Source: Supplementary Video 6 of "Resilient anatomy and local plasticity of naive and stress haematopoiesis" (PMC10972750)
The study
The authors develop antibody stains to image blood-forming stem cells, progenitors and their progeny in mouse bone marrow, and map where these cells lie in normal mice, after acute insults and in ageing.

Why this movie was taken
It belongs to a set of cultures of different progenitor types (HSC, MPP, CFU-E, granulocyte progenitors, MDP) filmed to see how daughter cells behave after division outside the marrow. Here the cells are monocyte dendritic cell progenitors (MDPs), sorted from mouse bone marrow and grown in liquid medium with SCF, LIF, IL-3 and IL-6; no insult or drug is described. Cells settled for 12 h, then were imaged by widefield microscopy every 15 min for 36 h. Single panel; cells appear green on black, but the paper does not say what the green signal is. The printed clock runs from about 1 h to 36 h; scale bar 20 µm. No label in the frames names the cell type; this comes from the caption and file order.

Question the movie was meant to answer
When an MDP divides in culture, how are the daughter cells positioned relative to each other over time?

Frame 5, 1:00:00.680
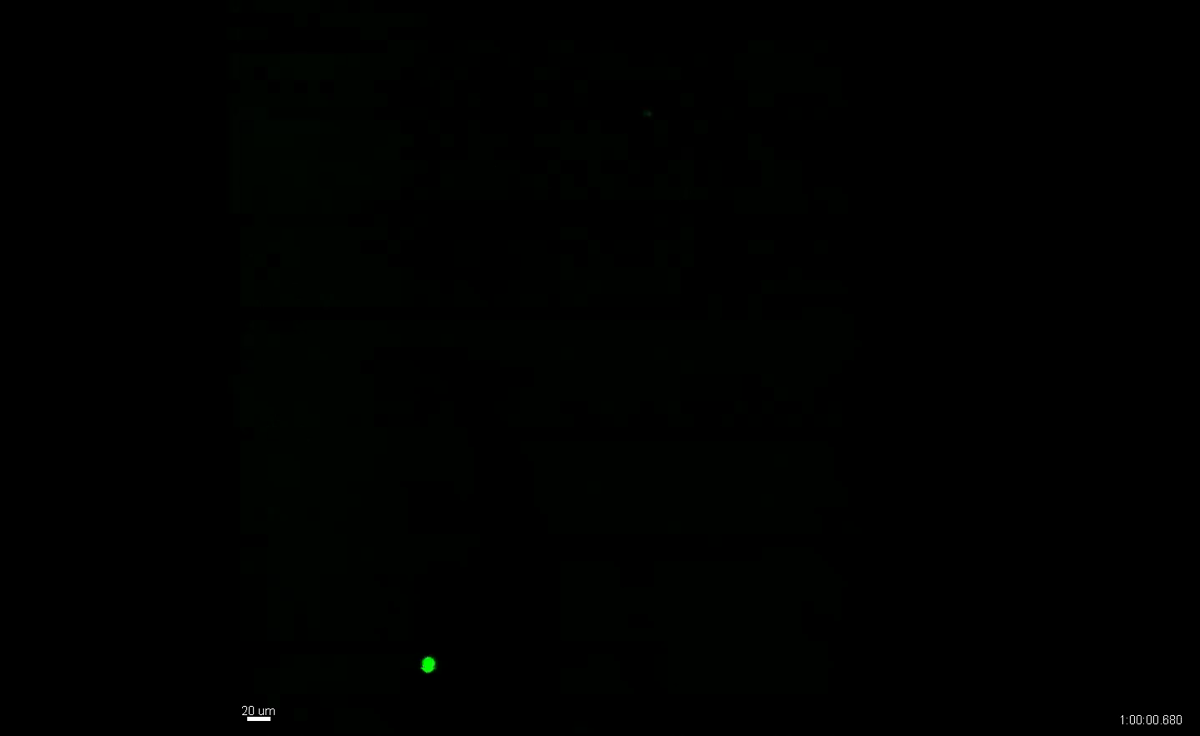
A single monocyte dendritic cell progenitor (MDP) sits alone in liquid culture, having had about 12 h to settle before filming, so any cells that later appear close to it are likely to be its own progeny. In marrow, MDPs are committed myeloid progenitors that give rise to monocytes and dendritic cells; they are sorted as Kit-positive, Flt3-positive cells with high CD115, the M-CSF receptor [PMC9577948]. Here SCF and IL-3, acting through Kit and the IL-3 receptor, should drive survival and proliferation, supported by IL-6 and LIF through gp130. No M-CSF or Flt3 ligand is listed in the medium, so two of the MDP's own receptors may go largely unstimulated, and there is no stroma, vessel or marrow matrix to hold sisters together. The experiment therefore asks what daughters do on their own after division: stay in contact or move apart.

At the 1 h clock time the cell is compact, roughly 12 µm across and strongly labelled, as expected for an intact, undivided progenitor. It has shifted only about 4 µm since the clock started, so it is nearly at rest. The small irregularity on its margin is too fine and too close to the limit of the saturated, compressed image to be called a protrusion, and the cell-cycle stage cannot be read. A much dimmer speck lies several hundred micrometres away and could be a weakly labelled cell or a dead remnant. The label is unspecified, so brightness cannot be read as lineage or differentiation state.

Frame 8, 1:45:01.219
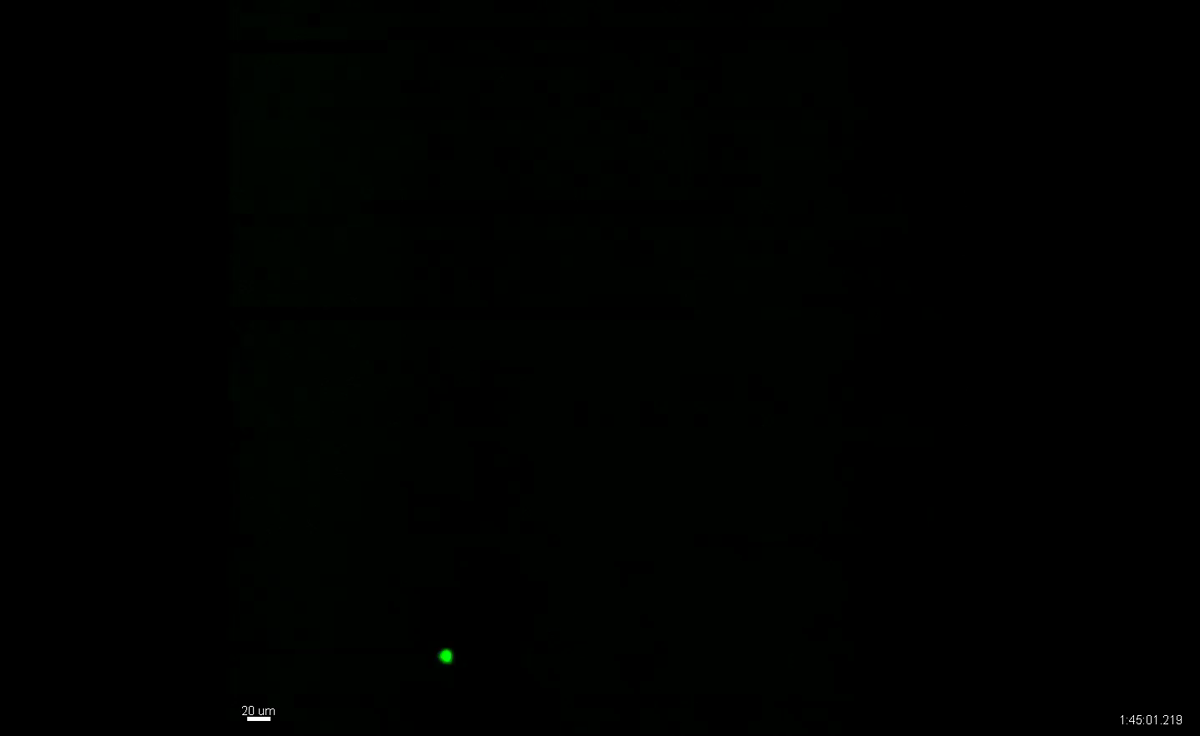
The MDP remains a single, undivided cell and has begun to shift position. It stays nearly round, with no furrow, so nothing suggests cytokinesis. The cell moves about 2 µm and then 7 µm over the first 30 min, then about 17 µm, more than one cell diameter, in the last 15 min and in a different direction.

That uneven pattern would fit weakly adherent, amoeboid crawling, in which actin protrusion and myosin contraction move a progenitor without firm anchorage. Passive rolling or drift in the medium is equally possible, since no clear leading edge is visible. The distant speck cannot serve as a fixed reference for flow, because its image is carried over unchanged between frames by the video compression before it vanishes. The cell's edge softens slightly at the largest step, so a small change in height or focus may accompany the move. Rounding alone does not show mitotic entry, and no daughters exist yet to compare.

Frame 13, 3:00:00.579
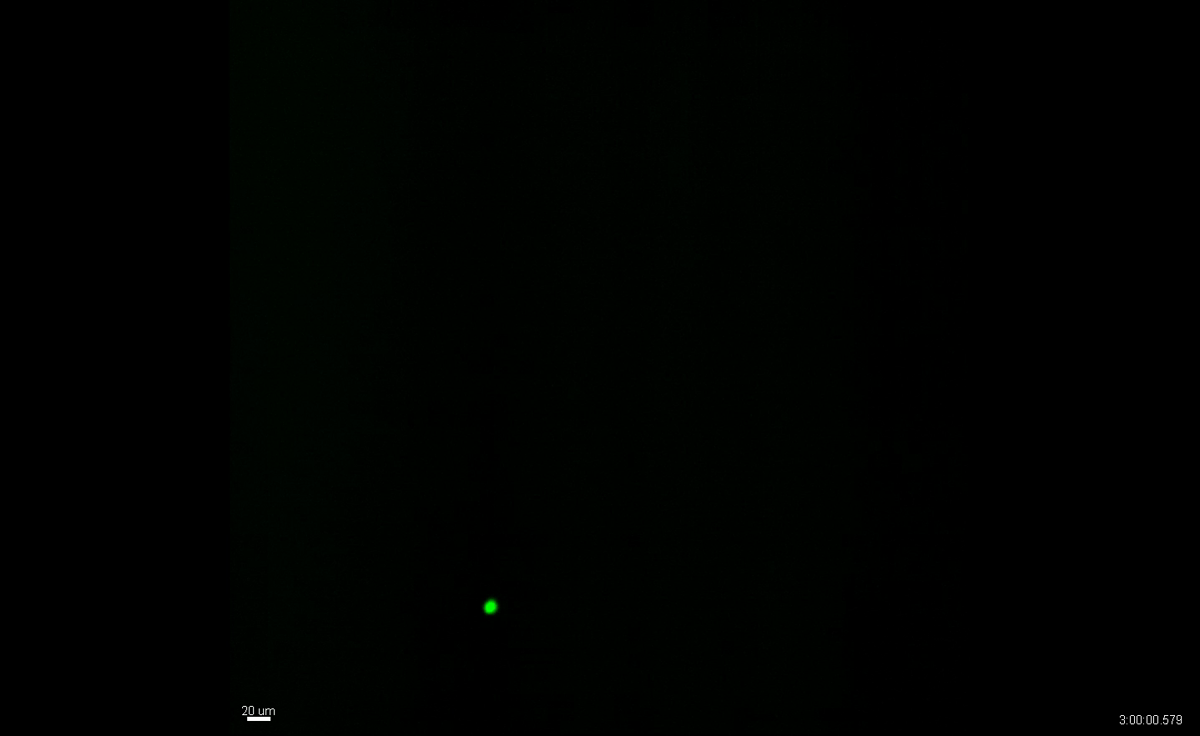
The MDP is still undivided and is now moving steadily rather than in isolated jumps. It travels about 10-20 µm in every 15 min step and ends roughly 55 µm, four to five cell diameters, from where it was at 1:45, mostly on one heading with one brief sideways reversal near 2:30. Its outline alternates between nearly round and slightly oval, with the long axis reorienting and no lasting tail. Low-adhesion amoeboid crawling, driven by cortical actomyosin, would fit this and would extend the earlier stop-and-go pattern into a more sustained run. Slow drift in the medium fits as well, since no second object is visible for reference, and the track of one cell cannot separate the two.

The cell dims around 2:45 and regains its brightness by 3:00, so it has neither died nor lost its label; a brief change in height or focus is likelier. No cleavage furrow appears. If this motility is active and daughters inherit it, they could separate soon after division.

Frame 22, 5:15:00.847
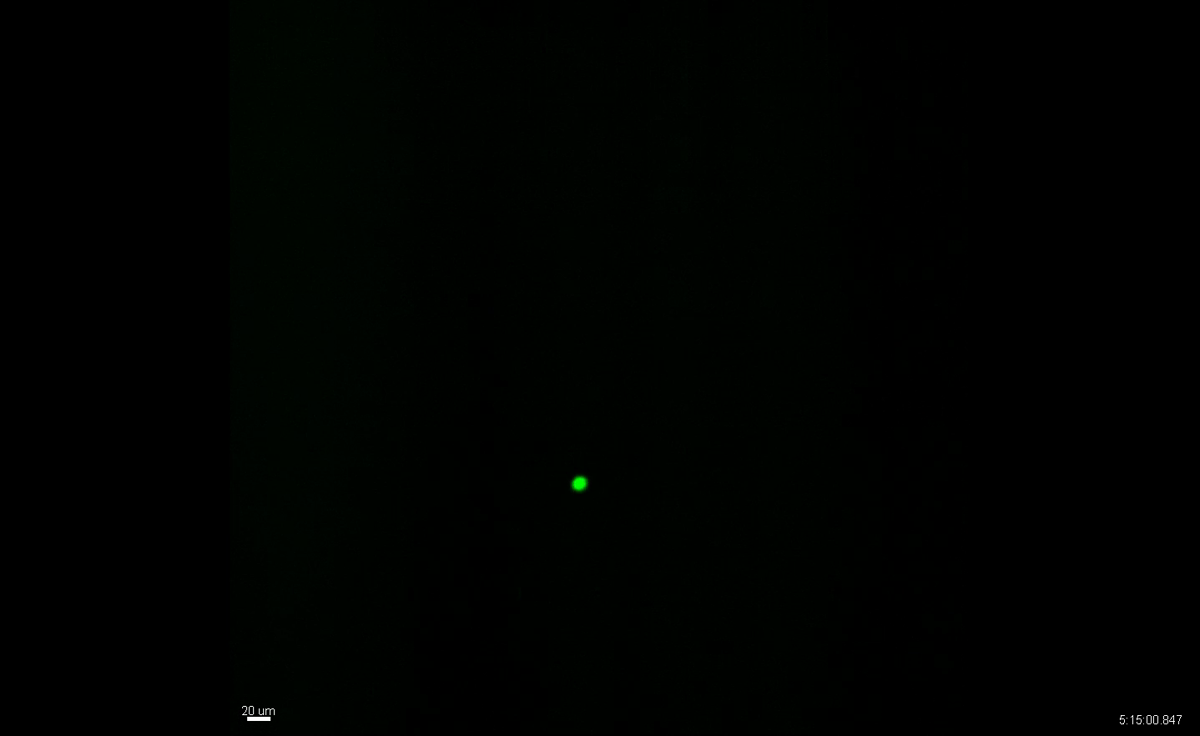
The MDP is still a single, undivided cell and keeps travelling. It covers about 125 µm net in 2 h 15 min, roughly ten cell diameters at about 1 µm/min. The path is nearly straight but the pace uneven: a fast step of about 25 µm before 3:45, hardly any progress by 4:00, a renewed run until 5:00, then a slower last step.

The speed is within reach of an amoeboid leukocyte, and the pauses would fit bursts of actin-driven protrusion and cortical contraction. However, such a straight course with no visible leading edge or tail also fits passive drift.

The cell is dimmer from about 3:30 to 4:30 and bright again by 5:00, so its label was not lost; a change in height or focus is likelier. It is rounder at 5:15 than at 5:00, but it has rounded up before without dividing, so this does not yet signal mitosis.

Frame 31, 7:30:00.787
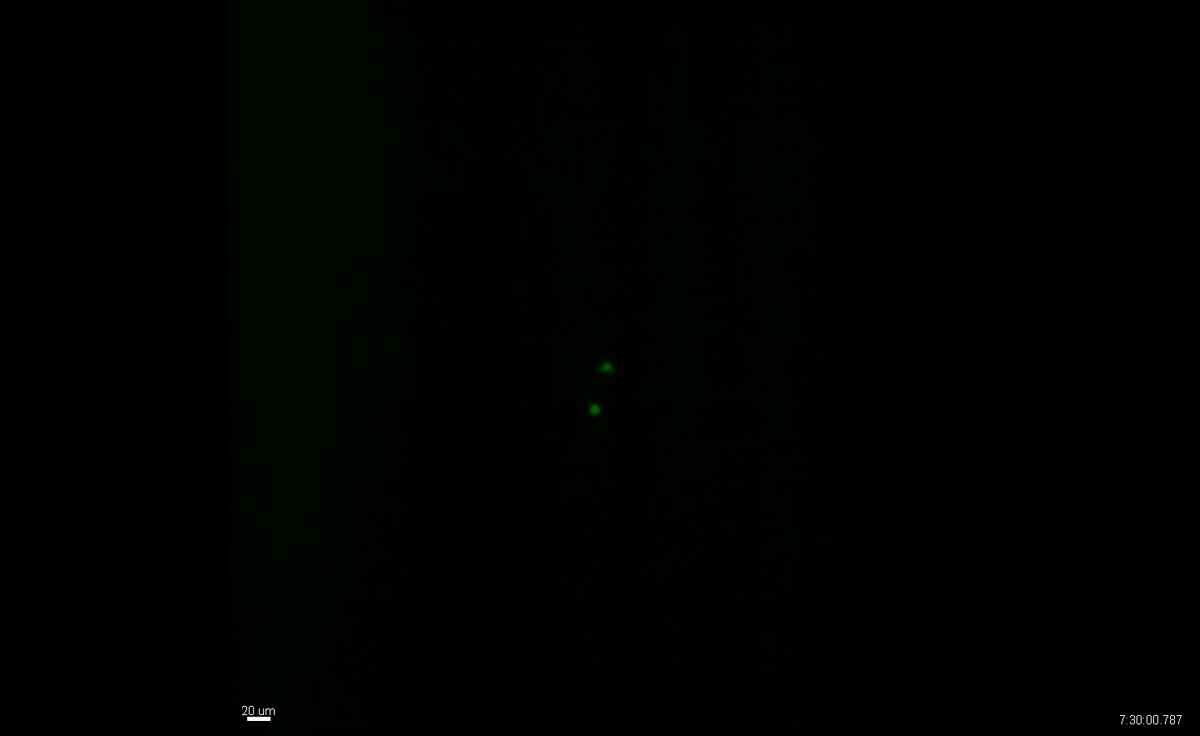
The MDP divides between 5:30 and 5:45, and its daughters soon part. It is still one round cell at 5:30; by 5:45 two similar-sized cells, each smaller than the parent, lie pressed together, and at 6:00 they still touch with centres about 9 µm apart. The rounding near 5:15-5:30 was therefore probably mitotic.

The sisters leave contact within the next 15 min but do not separate steadily: they are about 22-25 µm apart at 6:15-6:30, only 15 µm at 7:00, then about 36 µm at 7:30. Such reversals argue that neither lasting adhesion nor an intact short midbody bridge holds them together. Both become pointed at times, and one is drawn out sideways at 7:30, which fits regained protrusive, actomyosin-driven motility. Because the sisters move differently, uniform drift cannot explain their separation, though it could contribute to their shared advance along the parent's heading.

The newborn daughters carry almost identical total signal, so the label is shared equally. The drop from the parent is larger than halving alone would give, so loss of mitotic thickness or a focus change probably adds to it.

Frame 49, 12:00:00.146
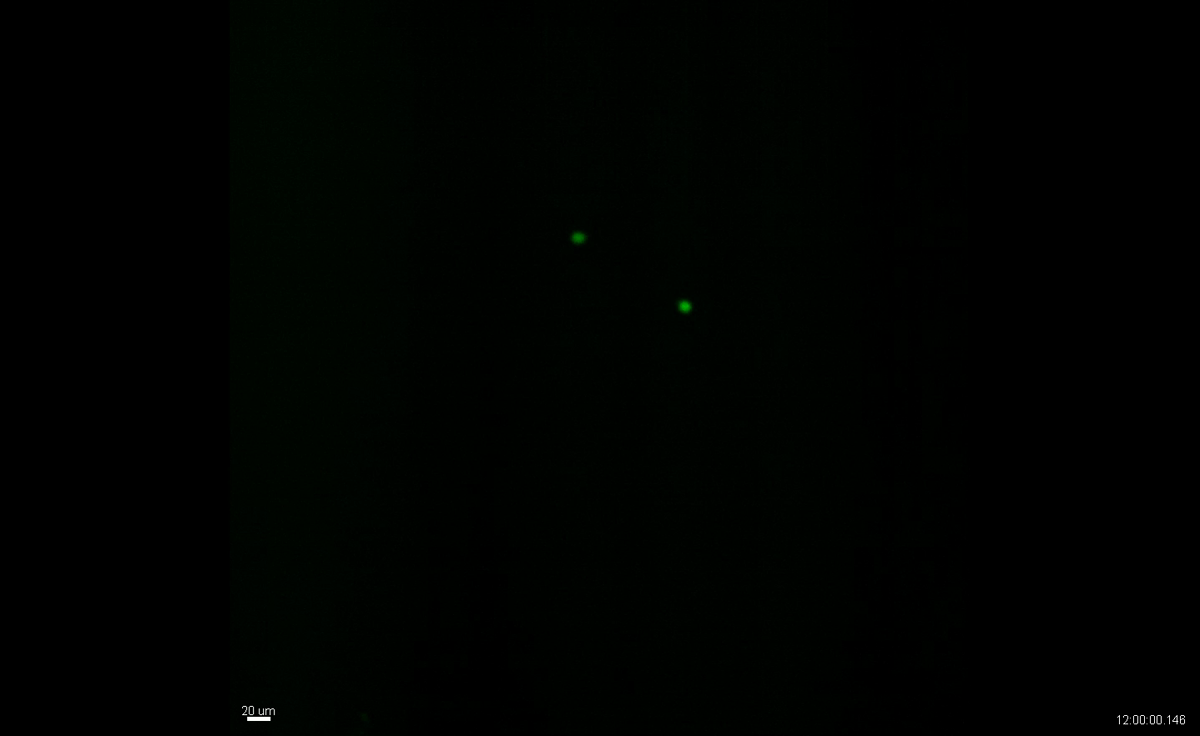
The two sister MDPs meet once more and then disperse, so contact between them is brief and does not hold. They close from about 35 µm to 14 µm by 8:15, apparently touching, yet are roughly 47 µm apart at 9:00. The gap stays near 50-58 µm until 11:00, then nearly doubles to about 105 µm by 12:00, some six hours after division. Early recoil by a stretched midbody bridge could explain the reunion, but a surviving tether is now unlikely.

Until about 9:45 the pair still advances together along the parent's heading at roughly 0.7 µm/min, so drift of the medium may have contributed to that travel and to the parent's. The shared advance then largely stops, and the sisters later move in opposite directions, one about twice as far as the other. Uniform drift cannot produce that, so independent amoeboid crawling now looks more probable. One cell tapers to a point around the 8:15 meeting, as a crawling cell would, although most of the time both are compact without clear leading edges. Repulsion is not needed: two independent walkers would also spread.

Neither sister divides in this interval. Both are brighter than at 7:30; large swings between frames point to focus or height, although growth and new label could also add to the rise.

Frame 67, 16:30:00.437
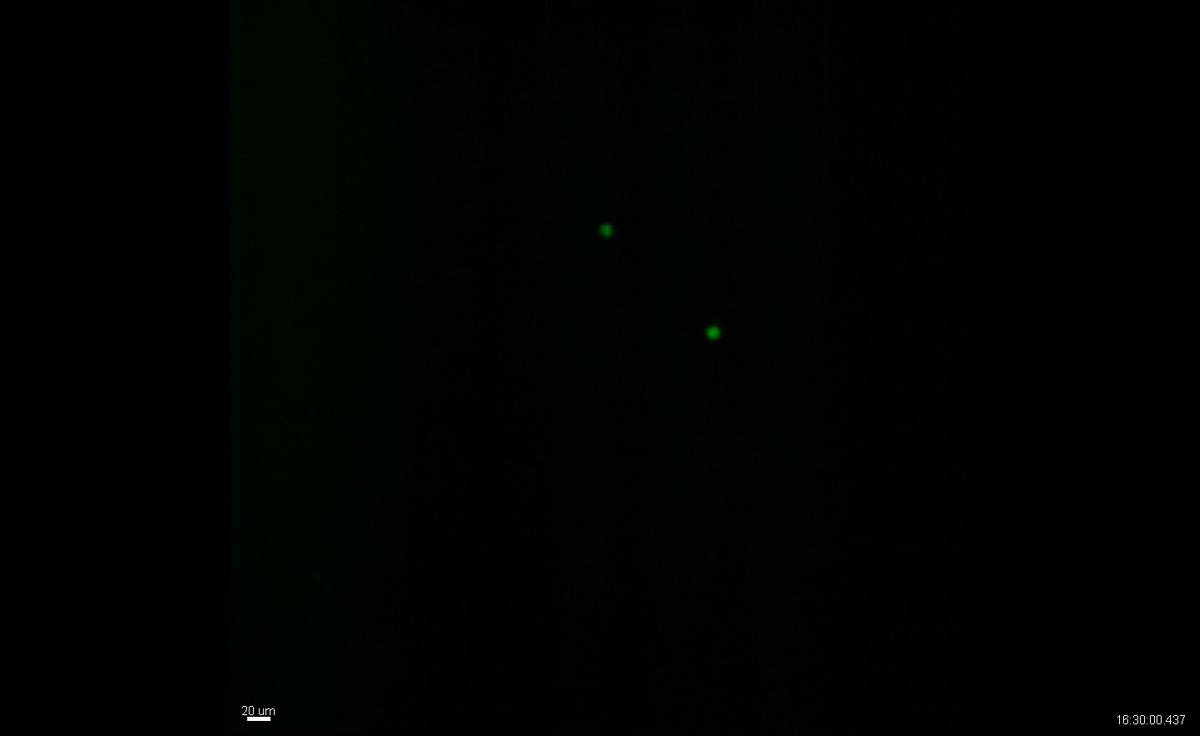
The sister MDPs stay apart but stop dispersing. One pauses while the other wanders, so the gap rises from about 105 µm to 134 µm by 12:45, narrows to about 80 µm at 15:00, and returns to about 120 µm. The earlier doubling was therefore not the start of steady dispersal.

The brighter sister moves about 25 µm by 12:45, then stays within a few micrometres of the same place. The dimmer sister approaches by roughly 55 µm, retreats about 35 µm within 45 min, and slows. A common drift cannot produce this, which further favours independent, intermittent amoeboid motility. The parked cell may be transiently adherent or less polarised, though if it is stuck, fluctuating local flow could still carry its sister.

The approach ends far short of contact, so neither lasting attraction nor contact repulsion is needed. About 10.5 h after birth, both remain single, compact and undivided, probably still in interphase.

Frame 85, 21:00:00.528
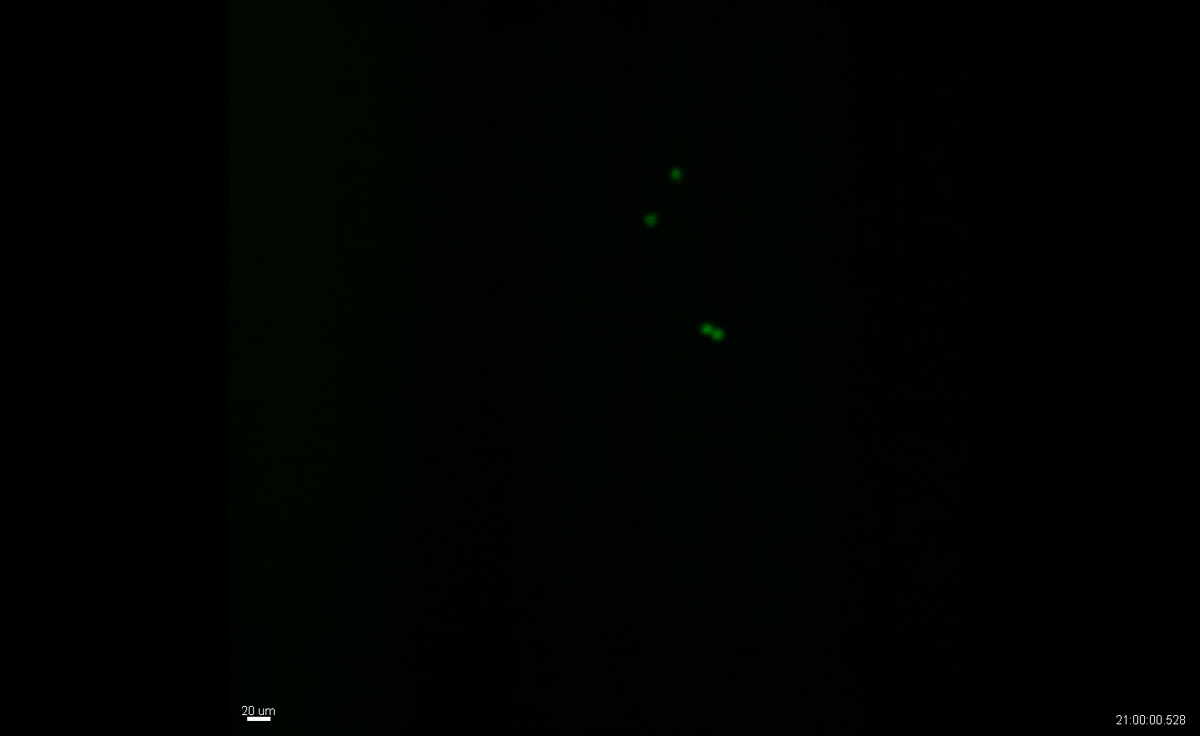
Both sister MDPs divide again, giving four cells. The parked sister divides between 17:45 and 18:00. The other divides between 18:30 and 18:45, after travelling about 50 µm, mostly sideways, which brings it only some 25 µm closer to its sister. Cycles of roughly 12-13 h, ending within 1 h of each other, suggest the sisters inherited similar cell-cycle timing and kept proliferating under the supplied cytokines. The parked cell's daughters together carry about the signal their mother had, so that division splits the label between them.

The two new pairs then behave differently. The wanderer's daughters ease from about 9 to 15 µm apart by 20:00, when a thin link briefly spans the space between them. They then part in successive steps to about 43 µm by 21:00, moving in roughly opposite directions. That fits a midbody tether or a drawn-out contact giving way as motility resumes, although one frame cannot tell a midbody from a protrusion. The parked cell's daughters stay 9-12 µm apart, touching or nearly so, for at least 3 h with little change in axis. They may be held by a late midbody or sister adhesion, or may simply be as immobile as their parent was. Brief contact, as after the first division, is therefore not a fixed rule for MDP daughters.

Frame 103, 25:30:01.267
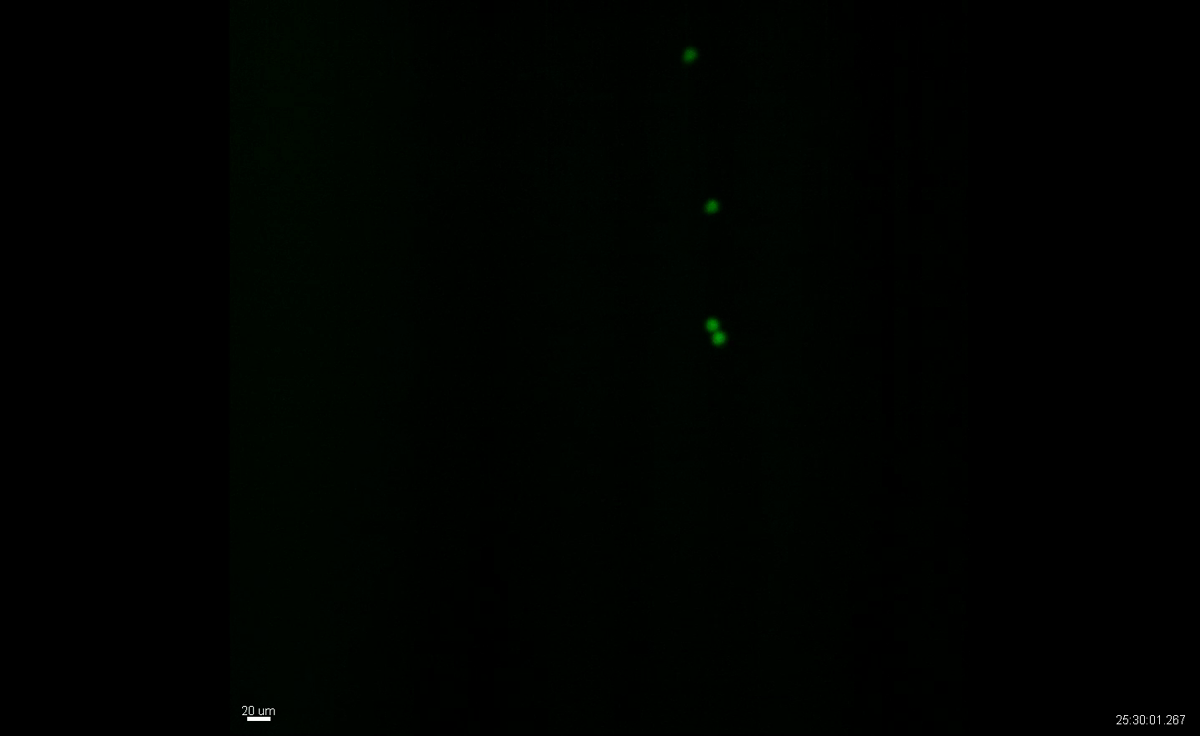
The four MDPs now show two opposite outcomes: one sister pair disperses while the other stays together. None divides, as expected about 7-8 h into a cycle that lasted 12-13 h last time. The wanderer's daughters go from about 43 to 80 µm apart by 23:15 and 120 µm by 24:45, then hardly widen. One travels roughly 100 µm away in uneven runs. The other crosses sideways, comes within about 80 µm of the attached pair, then backs off, so neither mutual attraction nor shared drift explains their paths. Independent amoeboid crawling fits best.

The parked cell's daughters stay in apparent contact, though their axis turns by about 35°, so the junction pivots and they are not rigidly fixed in place. Their centres ease from about 10 to 12-13 µm apart, probably because both cells grow. After more than 7 h, an uncut midbody is less likely than sister adhesion or low motility. Whether mobility itself is inherited is suggestive only, from one family.

